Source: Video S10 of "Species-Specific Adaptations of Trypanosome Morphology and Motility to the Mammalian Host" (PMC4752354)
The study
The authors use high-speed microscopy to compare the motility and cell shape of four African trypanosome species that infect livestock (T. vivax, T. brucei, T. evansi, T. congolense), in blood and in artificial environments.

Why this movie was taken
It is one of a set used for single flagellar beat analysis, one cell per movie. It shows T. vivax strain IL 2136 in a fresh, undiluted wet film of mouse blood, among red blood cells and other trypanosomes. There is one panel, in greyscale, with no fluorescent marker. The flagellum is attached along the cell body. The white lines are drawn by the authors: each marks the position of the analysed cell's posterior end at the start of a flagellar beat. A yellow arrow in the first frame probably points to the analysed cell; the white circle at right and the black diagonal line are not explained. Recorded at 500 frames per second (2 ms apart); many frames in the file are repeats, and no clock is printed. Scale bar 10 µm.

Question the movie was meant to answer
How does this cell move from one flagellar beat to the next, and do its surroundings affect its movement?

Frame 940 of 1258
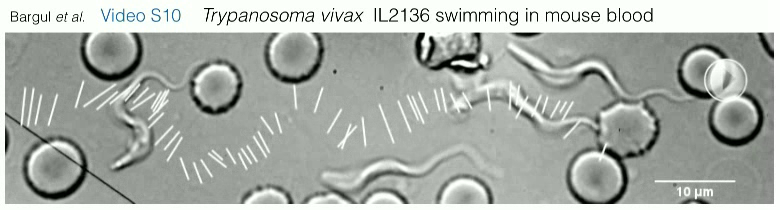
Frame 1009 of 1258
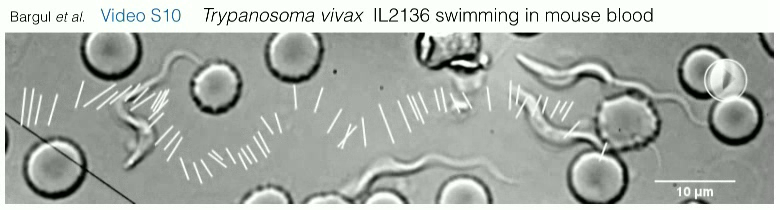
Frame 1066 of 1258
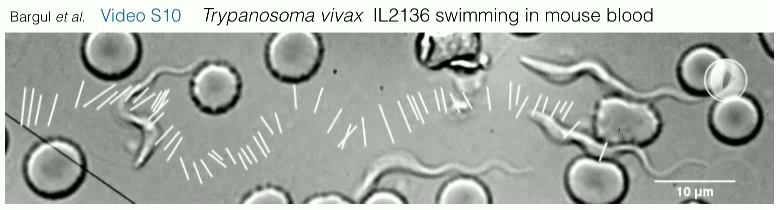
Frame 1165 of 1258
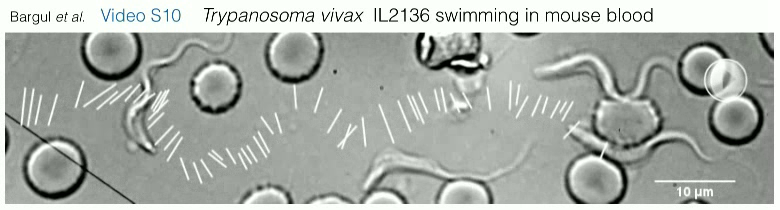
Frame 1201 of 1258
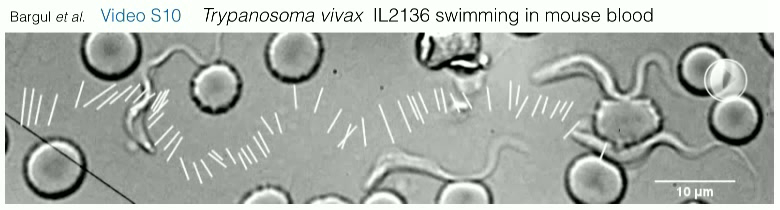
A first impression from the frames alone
Swimming bends dent living red cells, and the smooth cell changes from brief recoil to sustained compression. The smooth red cell first flattens and rounds up, then takes a sharp dent whose deepest point follows the bend rearward, and finally stays pressed in as the thick body fills the gap. The coordinated shape change supports pressure rather than overlap alone. Red cells are soft, so the dent could serve as a force sensor for a single beat. Earlier T. brucei work cited in the notes reported displacement without deformation (PMC3499580), so a difference of species, film thickness or red-cell state is worth testing. Thrust from the contact is not shown.

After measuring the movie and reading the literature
Swimming trypanosomes visibly squash red blood cells
As one Trypanosoma vivax parasite wriggled between two red blood cells, the cell that was traced was pressed in by more than a micrometre, whereas an earlier paper said the related T. brucei cannot deform red cells.

What is untested comes first: no 3D view, no red-cell stiffness, no tracking of the parasite's own curvature, and no tracing of red cells in the other movies. Direct contact, force and thrust are therefore inferred or open.

In undiluted mouse blood one Trypanosoma vivax cell threads a notch between a smooth and a crenated red cell. Before contact the smooth cell's rim is steady to 0.06 µm. It is then pressed in by 0.69 µm at frame 1018, recoils to 0.22 µm at 1036, and is pressed in by 1.34 µm at 1066, while its width grows from 6.35 to about 6.85 µm. In both presses the indentation moves rearward, as the parasite's bends do. The crenated cell, between two parasites, loses about a micrometre of height. Outward movement of both free sides at frames 1060-1075 and partial recoil favour mechanical pressure over overlap or displacement alone.

Several results narrow the first reader's wording. The change is mainly flattening: concavity is only 0.23 µm, and the trace gives 0.22 µm at frame 976 as well, with the flagellum near the rim. The indentation centre drifts forward again after 1075. Late on, the rear side stays out while the front side is at rest, so some whole-cell shift may be mixed in. The presses are irregular and no beat rhythm was recovered, so a single-beat force sensor is unsupported. 'Sustained' compression holds only to about frame 1174, because the rest is a still image; it is most simply the thick body filling the gap.

By eye, 3 of 5 other movies show red cells changing shape, two clearly: T. brucei in S11, where the cell rounds up again, and T. congolense in S14, where it becomes a dumbbell and then nearly round. S17 is mild; S9 and S16 do not decide. With one parasite per movie this disfavours, but does not exclude, a species difference.

The source paper's text passages, Fig 4 and Fig 6 report lateral contact and acceleration, not red-cell deformation. The nearest paper opened, the 2012 T. brucei study, says red cells are displaced but cannot be deformed; its video was not viewed. SEM work shows misshapen red cells in T. vivax infection, but in fixed cells. What is left as new is a measured live deformation, partly reversible, that conflicts with that statement. Red cells are soft (established knowledge), so it is physically unsurprising.

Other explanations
1. Optical overlap with an intact rim (about 4%). For: one brightfield plane, and the flagellum crosses the crenated cell's outline at frames 961-1015. Against: the bright inner rim moves and uncovered sides bulge. 3D views were not available.
2. Whole-cell shift or tilt alone (about 5%). For: displacement is common, the bottom edge is cropped, and late on the rear side stays out while the front side is at rest. Against: at frames 1060-1075 the top goes in while both sides go out and width grows by about 0.5 µm.
3. Spontaneous or adhesion-driven shape change (about 1%). Against: stable before contact, partly reversible, and pushed away from the parasite.
4. White line or repeated frames. The line disturbs the first trace, but the effect survives inpainting. Freezing affects only frames after about 1177.
5. Species difference as the reason for the 2012 result. Disfavoured, not excluded: one T. brucei (S11) and one T. congolense (S14) movie show deformation by eye. Film depth, trapping and red-cell state are untested.

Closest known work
Nearest: PMC3499580 (passages opened; its video not viewed). T. brucei: 'although RBC can be readily displaced by trypanosomes, erythrocytes cannot be deformed by the parasite'; in fresh mouse blood cells are 'displaced but not deformed', so force is well below 100 pN. Same: trypanosome pushing red cells in mouse blood. Different: opposite result here. Left as new: one measured, partly reversible red-cell deformation, plus by-eye examples.
PMC4752354 (source, passages opened): lateral red-cell contact and acceleration, no deformation.
PMC4884851 (passages opened): SEM of T. vivax in sheep with misshapen red cells and adhesion; fixed cells, no live denting.
PMC6759355 (passages opened): T. carassii anchored to and swimming among red cells; no denting in the passages returned.
PMC12136433 (passages opened): swimming model; no red-cell interaction in the passages returned.
PMC4180810 and PMC6187515: abstract openings only, not opened.

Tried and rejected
Sustained compression to frame 1201: frozen from about 1177. Species difference: disfavoured by S11 and S14. First rim trace, distorted by the white line: redone with inpainting. Concavity as proof of a sharp dent: a similar value at frame 976. Beat period by autocorrelation: no peak. Neighbouring red cells as controls: not valid. Crenated-cell extents from frame 1156: detection failure. Six searches found no paper reporting red-cell denting by a swimming trypanosome. Not run: rim tracing in S11 and S14, parasite curvature tracking, and viewing the 2012 video.

